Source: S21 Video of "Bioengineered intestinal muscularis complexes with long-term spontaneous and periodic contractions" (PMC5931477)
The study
The authors develop serum-free media for intestinal muscularis cells (IMC), the mixed cells isolated from the gut's smooth muscle layers, and film mouse and human cultures, alone or with intestinal epithelium, to test what activity they show.

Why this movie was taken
It is part of the human co-culture test. Human IMC were grown in the human muscularis medium (no serum, no N-acetylcysteine); passaged human intestinal epithelial cells from adult donors were placed directly on top and co-cultured for 4 days. The IMC donor age is not stated for this movie (probably fetal). No drug or stimulus is mentioned. Single panel, apparently phase contrast, greyscale, with no fluorescent marker. The white arrow points to one epithelial cell cluster lying on the IMC; other structures are not labelled. Magnification 100x, room temperature (22 to 25°C). Playback is 20x real speed; there is no printed clock or scale bar, and the frame interval is not given.

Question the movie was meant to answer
What movement, if any, do the muscularis cells and the epithelial cluster on them show over time?

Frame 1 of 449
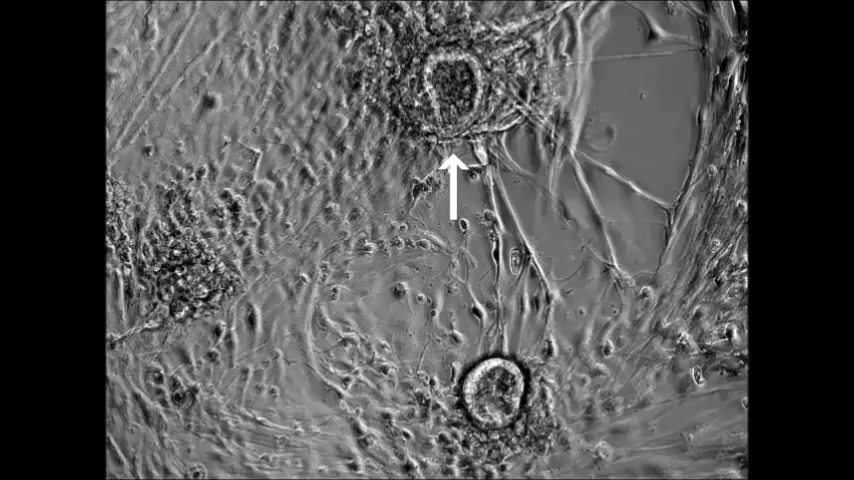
The muscularis cells have formed a connected but uneven tissue with an epithelial cluster lying on it. IMC cultures typically mix smooth muscle, interstitial cells of Cajal (ICC), enteric neurons, glia and fibroblasts, but without markers these can't be told apart here. Elongated, aligned cells form sheets, probably mostly smooth muscle and fibroblast-like cells, and elsewhere the cells have pulled together into dense mounds. Straight strands span a nearly cell-free gap between the arrowed mound and the neighbouring sheet. Their straightness suggests they carry tension and could pass a pull from one mass to another.

The arrowed epithelial cluster sits in one mound, its dark, packed centre enclosed by a bright border. A second rounded body with a sharp rim lies on another mound below it; it may also be epithelial, perhaps a hollow spheroid, but it is unlabelled.

In the intact gut, ICC generate slow waves that spread to coupled smooth muscle, calcium enters, and myosin shortens the cells; enteric neurons adjust this rhythm. Epithelium has no such contractile drive, so rhythmic displacement of the cluster would most likely mean the muscularis is moving it. The movie tests for that without added stimulus, at room temperature, which usually slows pacemaking. One frame can't separate resting tone from active contraction.

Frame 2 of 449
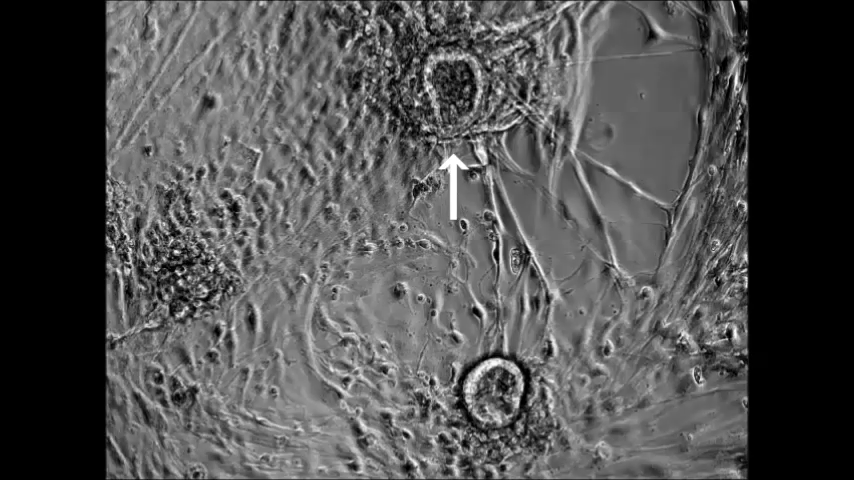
The muscularis shows no contraction over this single step. The strands bridging the gap keep the same length, angle and anchor points, and the arrowed epithelial cluster, the second rounded body and the mounds beneath them hold their places, so nothing is visibly pulling on the epithelium.

This stillness says little about whether the tissue can contract. In intact gut, slow waves are separated by seconds or more, longer at room temperature, and one frame step, even at 20x playback, probably covers only about a second or so. The interval could simply fall within a quiet phase between contractions, or the cells could be holding a steady tone. The unchanged straight strands fit steady tension, but they can't show whether myosin is actively maintaining it or whether stiff cells and matrix are carrying it passively. This pair therefore serves as a resting reference for judging later movement.

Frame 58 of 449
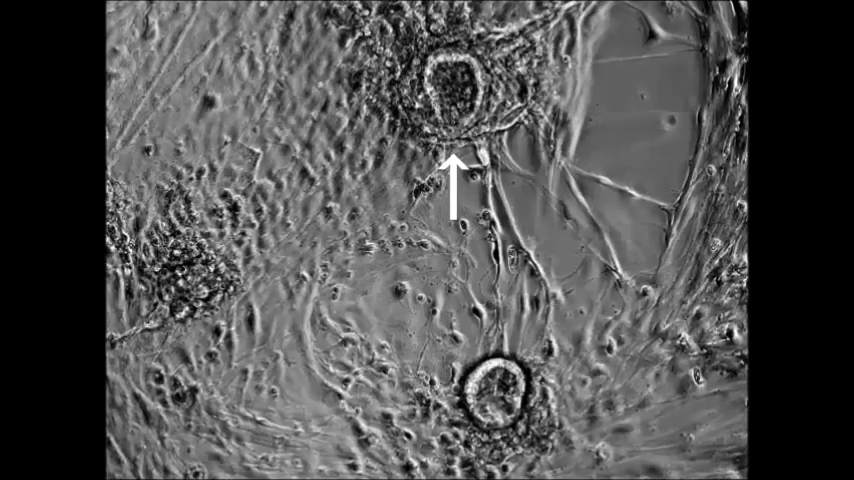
The muscularis begins a local pull beside the epithelial mound. For roughly the first half of the interval the tissue stays at rest. Then, from about frame 30, the junction where the gap-spanning strands meet the mound's flank moves inward and toward the lower sheet, in two steps, and it has not returned by the end. The strand to the lower sheet shortens slightly and the one to the far sheet swings and lengthens a little, while their far anchors hold. Both stay fairly straight, so they are probably under tension.

Smooth muscle-like cells in the flank or lower strand probably shorten through calcium-activated myosin. Relaxation of an opposing pull could look the same. A particle floating in the gap drifts the opposite way, so medium flow is a poor explanation.

The arrowed cluster shifts by only about 3% of its width, but it does so during the pull and toward the flank and lower edge, so cluster and junction come slightly closer. Shortening of the mound tissue between them would explain that. The second rounded body also edges sideways, by a similarly small amount. Without a return stroke, this could be the start of a phasic contraction or a slow change in tone.

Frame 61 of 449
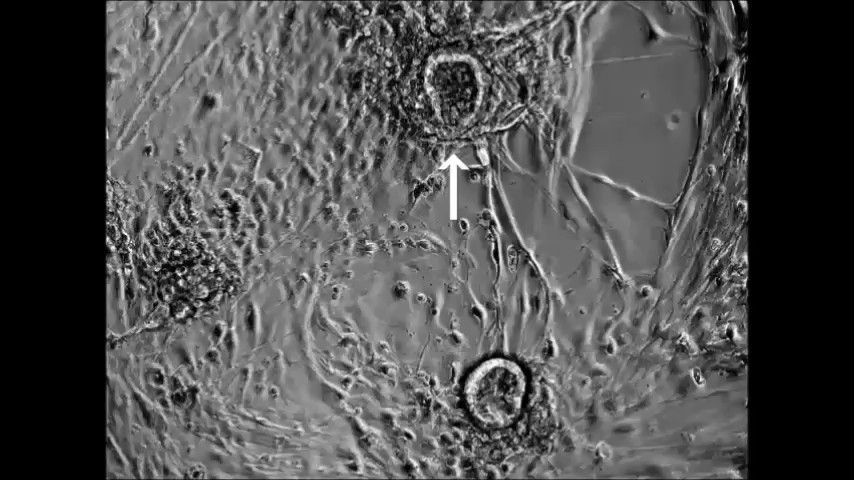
The muscularis shows no clear further shortening or relaxation over these three steps, so the local pull beside the epithelial mound seems to have paused or slowed below what can be resolved. The junction of the gap-spanning strands stays close to its displaced position, and the strands keep their straight course and far anchors. The particle in the gap, meanwhile, keeps drifting slowly away from the mound, which again suggests that medium flow does not set the strands' position.

The dense muscularis mound on the opposite side of the culture also keeps its outline and cell arrangement; its slight change in texture is probably video compression, not contraction. The arrowed epithelial cluster and the second rounded body are still.

The interval probably covers only a few seconds, so the hold could be the plateau of a slow contraction, with myosin maintaining force, or a new level of tone. A return stroke would favour phasic activity.

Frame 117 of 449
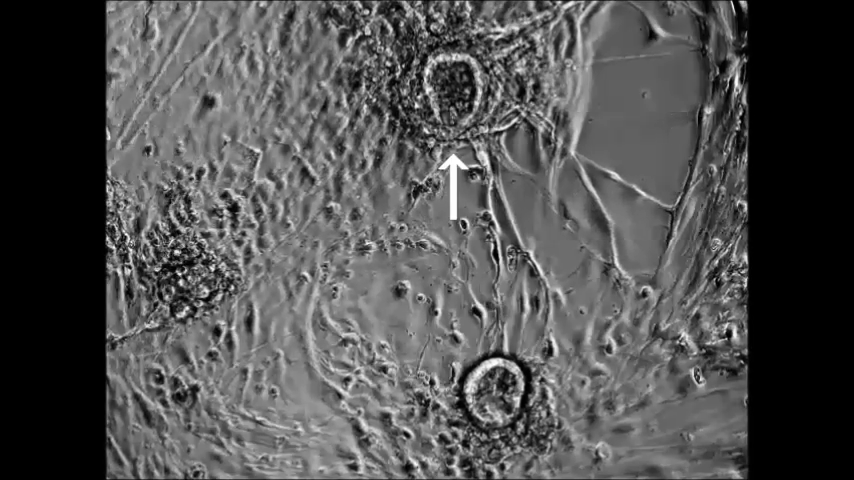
The muscularis is working phasically: the pull beside the epithelial mound lets go, returns, and lets go again. The strand junction first eases most of the way back, then is drawn inward and toward the lower sheet again, mainly between about frames 79 and 86. It then recovers more slowly, with a last quick step near 112, passing its earlier position by the end. This is the return stroke missing so far, so a lasting change in tone now looks unlikely.

The strand to the lower sheet is shorter and straight during the pull, then longer and bowed once released. The far strand mainly swings, with little change in length. This suggests that smooth muscle-like cells in the lower strand actively shorten, probably as calcium rises and myosin engages, with slower relaxation as calcium is cleared. Elastic recoil of the mound could help restore the junction.

The floating particle drifts steadily to the far sheet and stops there, without reversing with the strands. The arrowed epithelial cluster does not follow the second pull, but between about frames 95 and 117 it slides back by about 2% of its width, undoing most of its earlier sideways shift; the second rounded body moves back too. A little of the force therefore seems to reach both, loosely coupled to the strands. Whether ICC pace these pulls or the muscle cells start them themselves can't be seen.

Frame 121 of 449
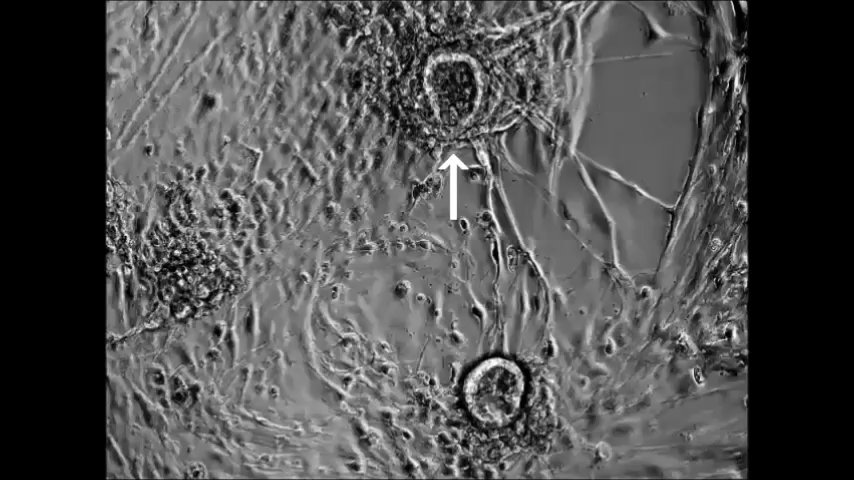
The muscularis is quiet across these four steps, with the strand beside the epithelial mound staying in its released state. The junction on the mound's flank holds its recovered position, and the strand to the lower sheet keeps its longer, bowed course, so neither a new pull nor clear further relaxation can be seen. Fine detail sharpens across the tissue at the end, but this is probably a video compression refresh, not a change in the cells.

The slow recovery has therefore levelled off, or is now too slow to resolve. The bow suggests this strand carries little tension between pulls, probably because calcium in its smooth muscle-like cells has fallen and myosin is less active. So short a pause can't reveal the interval between contractions or whether they are regular.

The arrowed epithelial cluster, the second rounded body and the opposite muscularis mound also stay put.

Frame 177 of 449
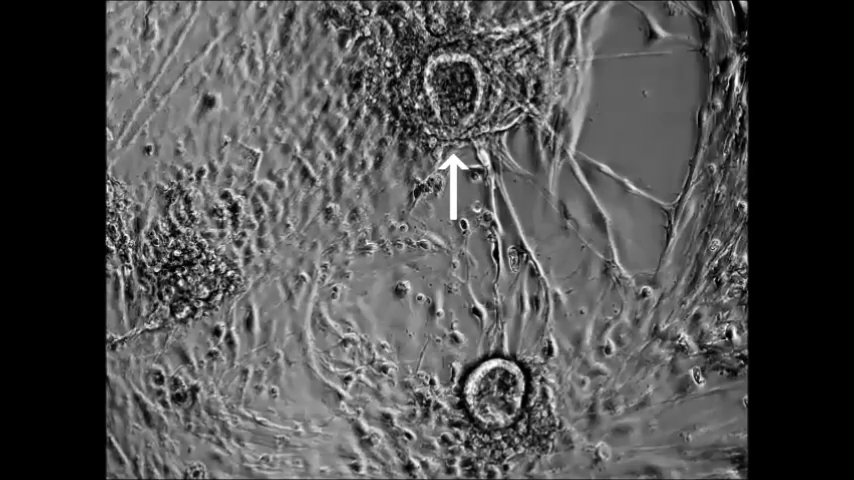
The muscularis rests beside the epithelial mound for most of this interval, but the tissue under the second rounded body moves on its own. Between about frames 145 and 170 the second body and the mound around it slide sideways, toward the side of the gap-spanning strands, by about 4% of the body's width. The strand junction stays within small wobbles during most of this shift, and the opposite mound does not take part. Smooth muscle-like cells in that second mound are probably contracting locally, separately from those beside the epithelial mound. The arrowed epithelial cluster makes only a slight shift, earlier and by about 2% of its width.

From about frame 170 the strand junction and the upper part of the lower strand then shift inward and slightly downward, about a third as far as in the two earlier pulls, while the strand's lower end barely moves. The lower strand stays bent and doesn't clearly shorten, so cells in the flank are more likely to drive this small pull. Late elastic recoil would draw the junction outward instead, as in the earlier releases, so it fits poorly.

The pause at the junction is longer than the gap between the two earlier pulls, which suggests weak or uneven pacing, perhaps at room temperature.

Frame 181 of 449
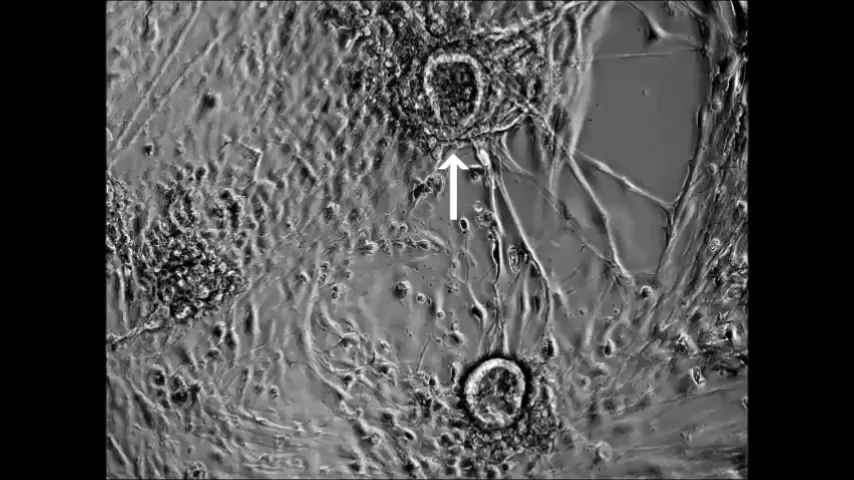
The muscularis holds the small pull in the mound's flank over these four steps, neither strengthening nor releasing it. The strand junction keeps the inward position it had just reached, the strand to the lower sheet keeps its bend and length, and both far anchors hold. The slight change in texture at the end is probably a compression refresh.

A brief, weak shortening in the flank that is now at its plateau would look like this, with calcium still somewhat raised and myosin engaged. The interval probably covers only a few seconds, so it can't show whether the tissue will return or has taken up a new resting position. The persistent bend suggests that the lower strand carries little tension, so its own smooth muscle-like cells have probably not begun to pull.

The arrowed epithelial cluster stays still, and the second rounded body keeps the position to which it recently shifted, so no new force is visible on either.

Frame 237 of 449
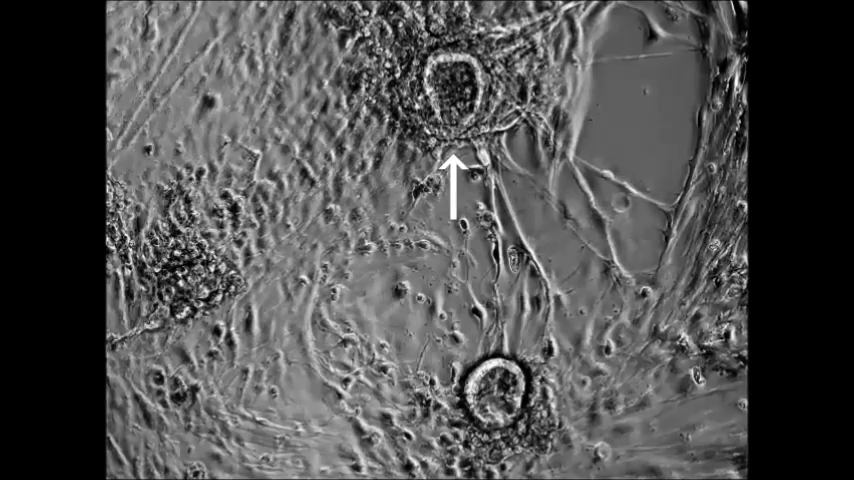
The muscularis beside the epithelial mound makes a run of small pulls rather than staying quiet. The held inward shift first lets go between about frames 184 and 197, so it was a weak but reversible contraction. The strand junction then moves inward and slightly downward again at about 200–206, recovers by about 217, and moves the same way a third time from about 219 to 230, still displaced at the end. Each excursion is about a quarter to a third of the two large early pulls. Smooth muscle-like cells are probably contracting weakly and repeatedly as calcium rises and falls, with few cells recruited each time.

During the third shift the lower strand becomes kinked and beaded instead of straightening, and a bulge rounds up along the far strand. Local shortening within the strands could do this, but relaxation of the mound's flank, leaving both strands slacker, fits at least as well. A rounded body drifts past the lower strand just as this shift begins, so contact can't be excluded.

The second rounded body slides partway back from its own earlier shift by about frame 205, which supports a separate, reversible contraction in its mound. The arrowed epithelial cluster doesn't clearly follow.

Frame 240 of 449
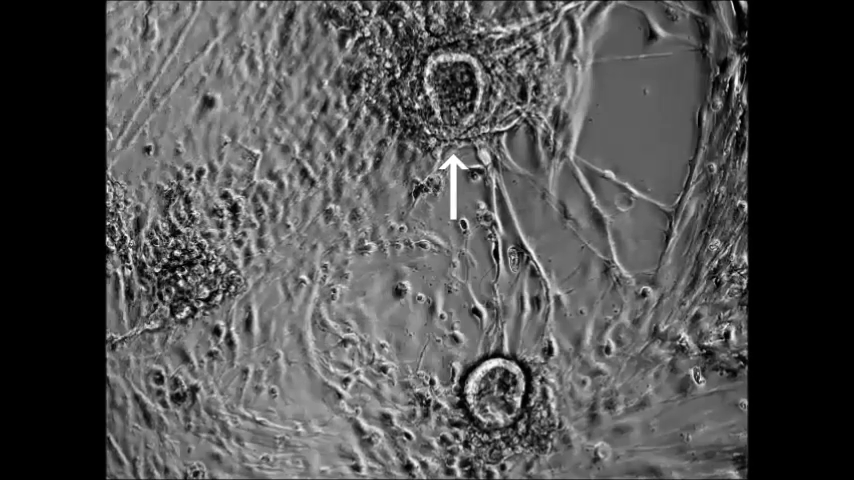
The muscularis holds its new state across these three steps, with neither a further pull nor a recovery beside the epithelial mound. The strand junction stays displaced to within a small wobble, the lower strand keeps its kinks, and the bulge on the far strand keeps its shape.

The rounded body in the gap drifts a little farther from the lower strand toward the far sheet, yet the strands don't spring back or follow it. Contact with it is therefore unlikely to be holding the strands in place, although a brief push earlier remains possible.

The hold doesn't separate the two leading explanations. Smooth muscle-like cells in the strands could be maintaining a local contraction, or the flank could have relaxed and left the strands slack. The persistent kinks still fit slack at least as well. The arrowed epithelial cluster and the second rounded body remain still, so no visible force is reaching them.

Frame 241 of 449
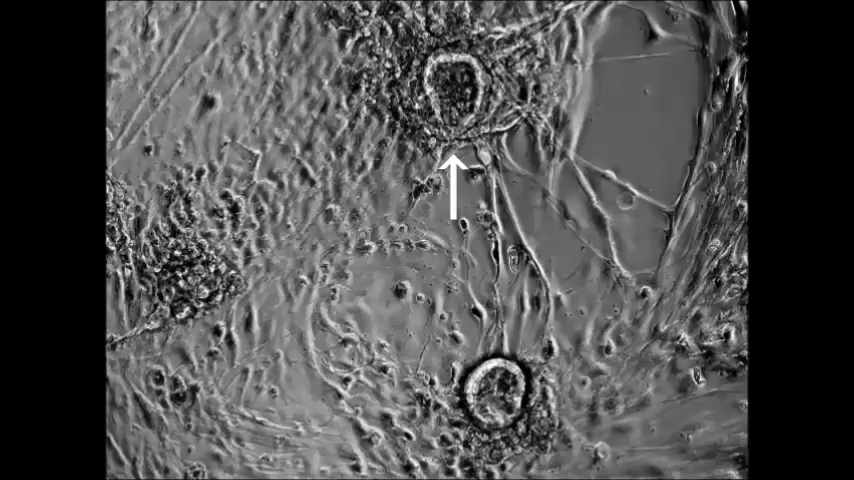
The muscularis makes no resolvable movement in this single step, so the displaced state beside the epithelial mound simply continues. The strand junction, the kinked lower strand and the bulge on the far strand all keep their positions, which still doesn't separate a held local contraction from a flank that has relaxed and left the strands slack.

In the thin sheet between the mounds, the row of rounded cells and the slender branched cell beside it keep their spacing and shape, so these cells are not visibly shortening or being stretched. The finer texture that appears across this sheet is a video compression refresh, like those near frames 61, 121 and 181, and not a twitch of the cells.

The arrowed epithelial cluster and second rounded body are also still. One step probably covers only about a second, too brief to reveal a slow contraction or recovery.

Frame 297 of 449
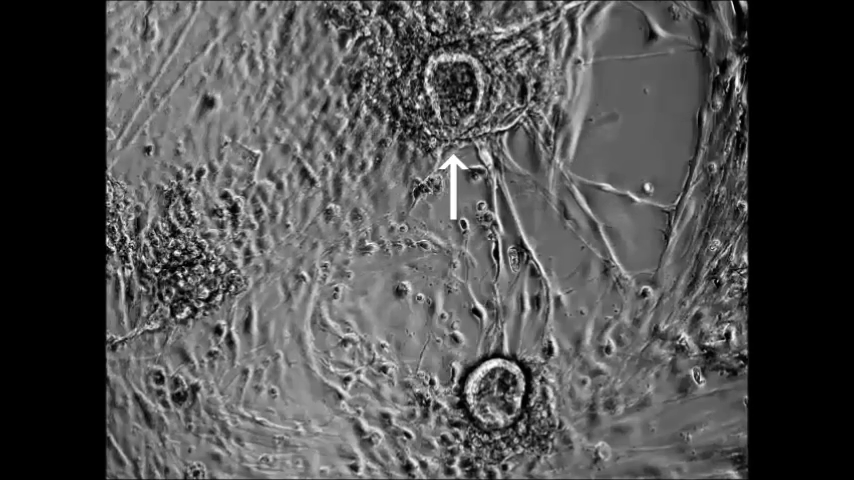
The muscularis pulls twice beside the epithelial mound, weakly and then strongly. After easing partway outward, the strand junction makes a small inward step at about frames 253–258 and then holds. At about 290–295 it makes a much larger step, inward and toward the lower sheet, as in the first two pulls. In this fast step the lower strand shortens by about 5% and its upper part loses most of its kinks, while the far strand swings with little change in length and both far anchors hold.

Shortening with straightening points to active contraction of smooth muscle-like cells in the lower strand, probably as calcium rises and engages myosin. Relaxation of the flank alone should have left the strand slacker. The inward component suggests that cells nearer the mound also pull.

The rounded body meets the far strand at about the time of the small step, so contact may have added to that one, but it is an unlikely trigger for the fast step, which comes well after. The second rounded body also edges sideways near the small step, by less than 2% of its width, before drifting slowly back. The arrowed epithelial cluster hardly moves during the fast step, so that force stays local to the strands and flank.

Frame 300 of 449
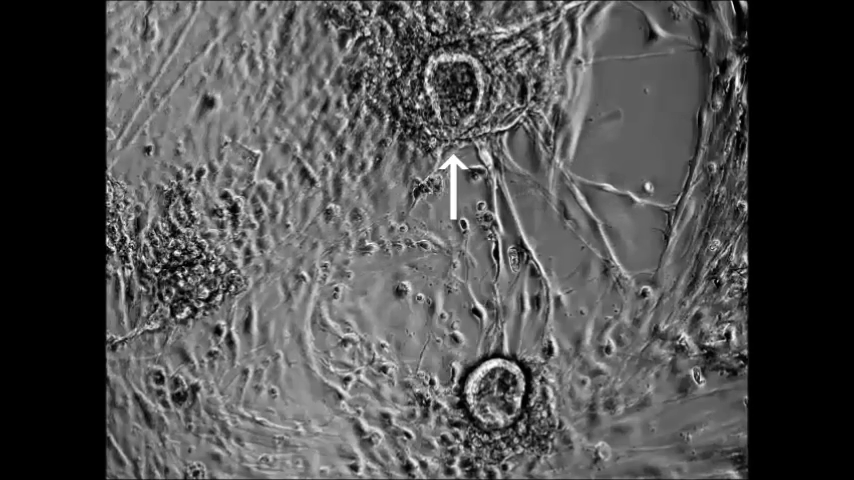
The muscularis holds the pull it has just made, with no resolvable further shortening and no release over these three steps. The strand junction beside the epithelial mound stays in its displaced position, the upper part of the lower strand remains fairly straight, and the far strand keeps its new angle with its anchor in place.

Because the new position persists, the fast step was a real change in the tissue rather than flicker between frames. Smooth muscle-like cells in the lower strand are probably at a force plateau, with calcium still high enough to keep myosin engaged, as in the hold after the first pull. The interval probably covers only a few seconds, so a lasting rise in tone would look the same; a slow return would support another phasic contraction.

The arrowed epithelial cluster and second rounded body stay still, so even the held pull does not visibly displace the epithelium.

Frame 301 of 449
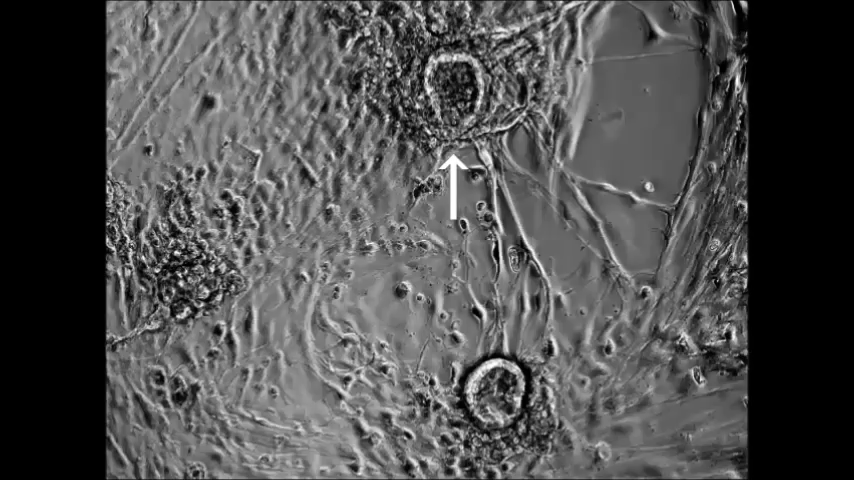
The muscularis keeps holding its pull beside the epithelial mound, with no resolvable shortening or release in this single step. The strand junction, the fairly straight upper part of the lower strand and the far strand all stay where the fast step left them. The finer texture across the tissue is probably another compression refresh, not a twitch.

The long strands linking the epithelial mound to the mound under the second rounded body also keep their length, course and attachments. They could carry force between the two mounds, but neither the arrowed epithelial cluster nor the second body shifts, so no change in pull along this route is visible.

One step probably covers only about a second. Smooth muscle-like cells could still be at a calcium-driven plateau, since the earlier release was slow enough to be missed over so short a time; a lasting rise in tone remains possible.

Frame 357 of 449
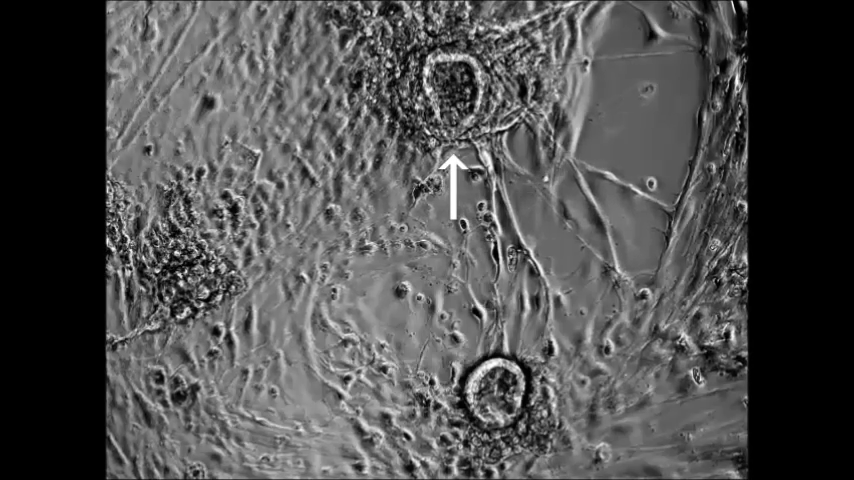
The muscularis lets go of its strong pull beside the epithelial mound, then makes a weaker one. The strand junction starts back soon after frame 301, moving outward and up the mound's flank, and most of the return is over by about frame 315. At about 334–340 it moves inward and toward the lower sheet again, about a third as far, holds until about 352, and is on its way back out by the end. A lasting rise in tone therefore looks unlikely for either pull, and both fit phasic contraction.

The lower strand lengthens and bends as the junction returns from the strong pull, while its lower anchor stays almost fixed and the far strand swings. Smooth muscle-like cells in the lower strand are probably relaxing as calcium is cleared and myosin disengages, with elastic tissue in the flank drawing the junction back. This return takes longer than the fast step that preceded it, as in the second pull. In the weaker pull, fewer cells may be recruited or calcium may rise less.

A small bright body settles beside the flank shortly before the weaker pull, so it might have nudged the tissue, but it stays there while the junction returns. The arrowed epithelial cluster and second rounded body shift by no more than about 1–2% of their widths, so these pulls remain mostly local to the muscularis.

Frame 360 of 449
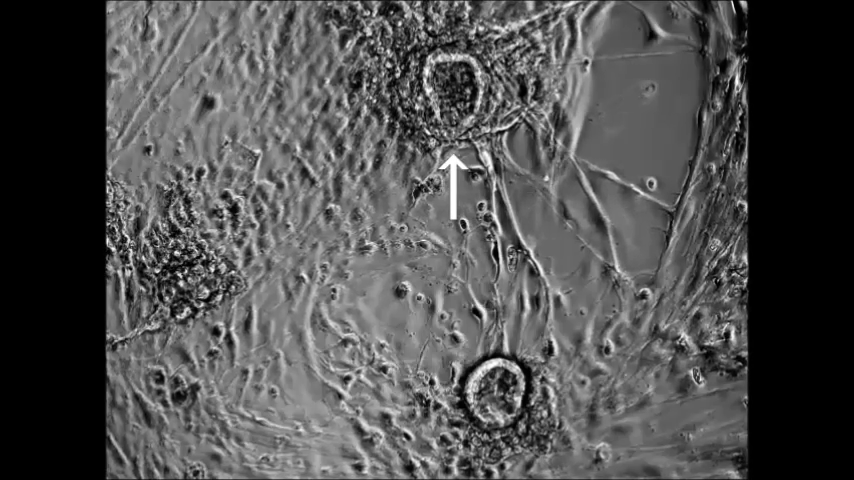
The muscularis is still relaxing beside the epithelial mound, finishing the release of its latest weak pull. Over these three steps the strand junction moves a little farther outward and up the flank, in the direction of the earlier releases and as a continuation of the movement already under way. The lower strand keeps its gentle bend, and both far anchors hold, so its smooth muscle-like cells don't visibly shorten.

Falling calcium and loss of myosin force, with elastic recoil of the flank, would explain this outward movement better than a contraction, because every pull so far has drawn the junction inward. The small bright body beside the flank stays put while the junction moves, so it is not holding or dragging the tissue.

The interval probably covers only a few seconds and can't show when the next contraction is due. The arrowed epithelial cluster and second rounded body remain still.

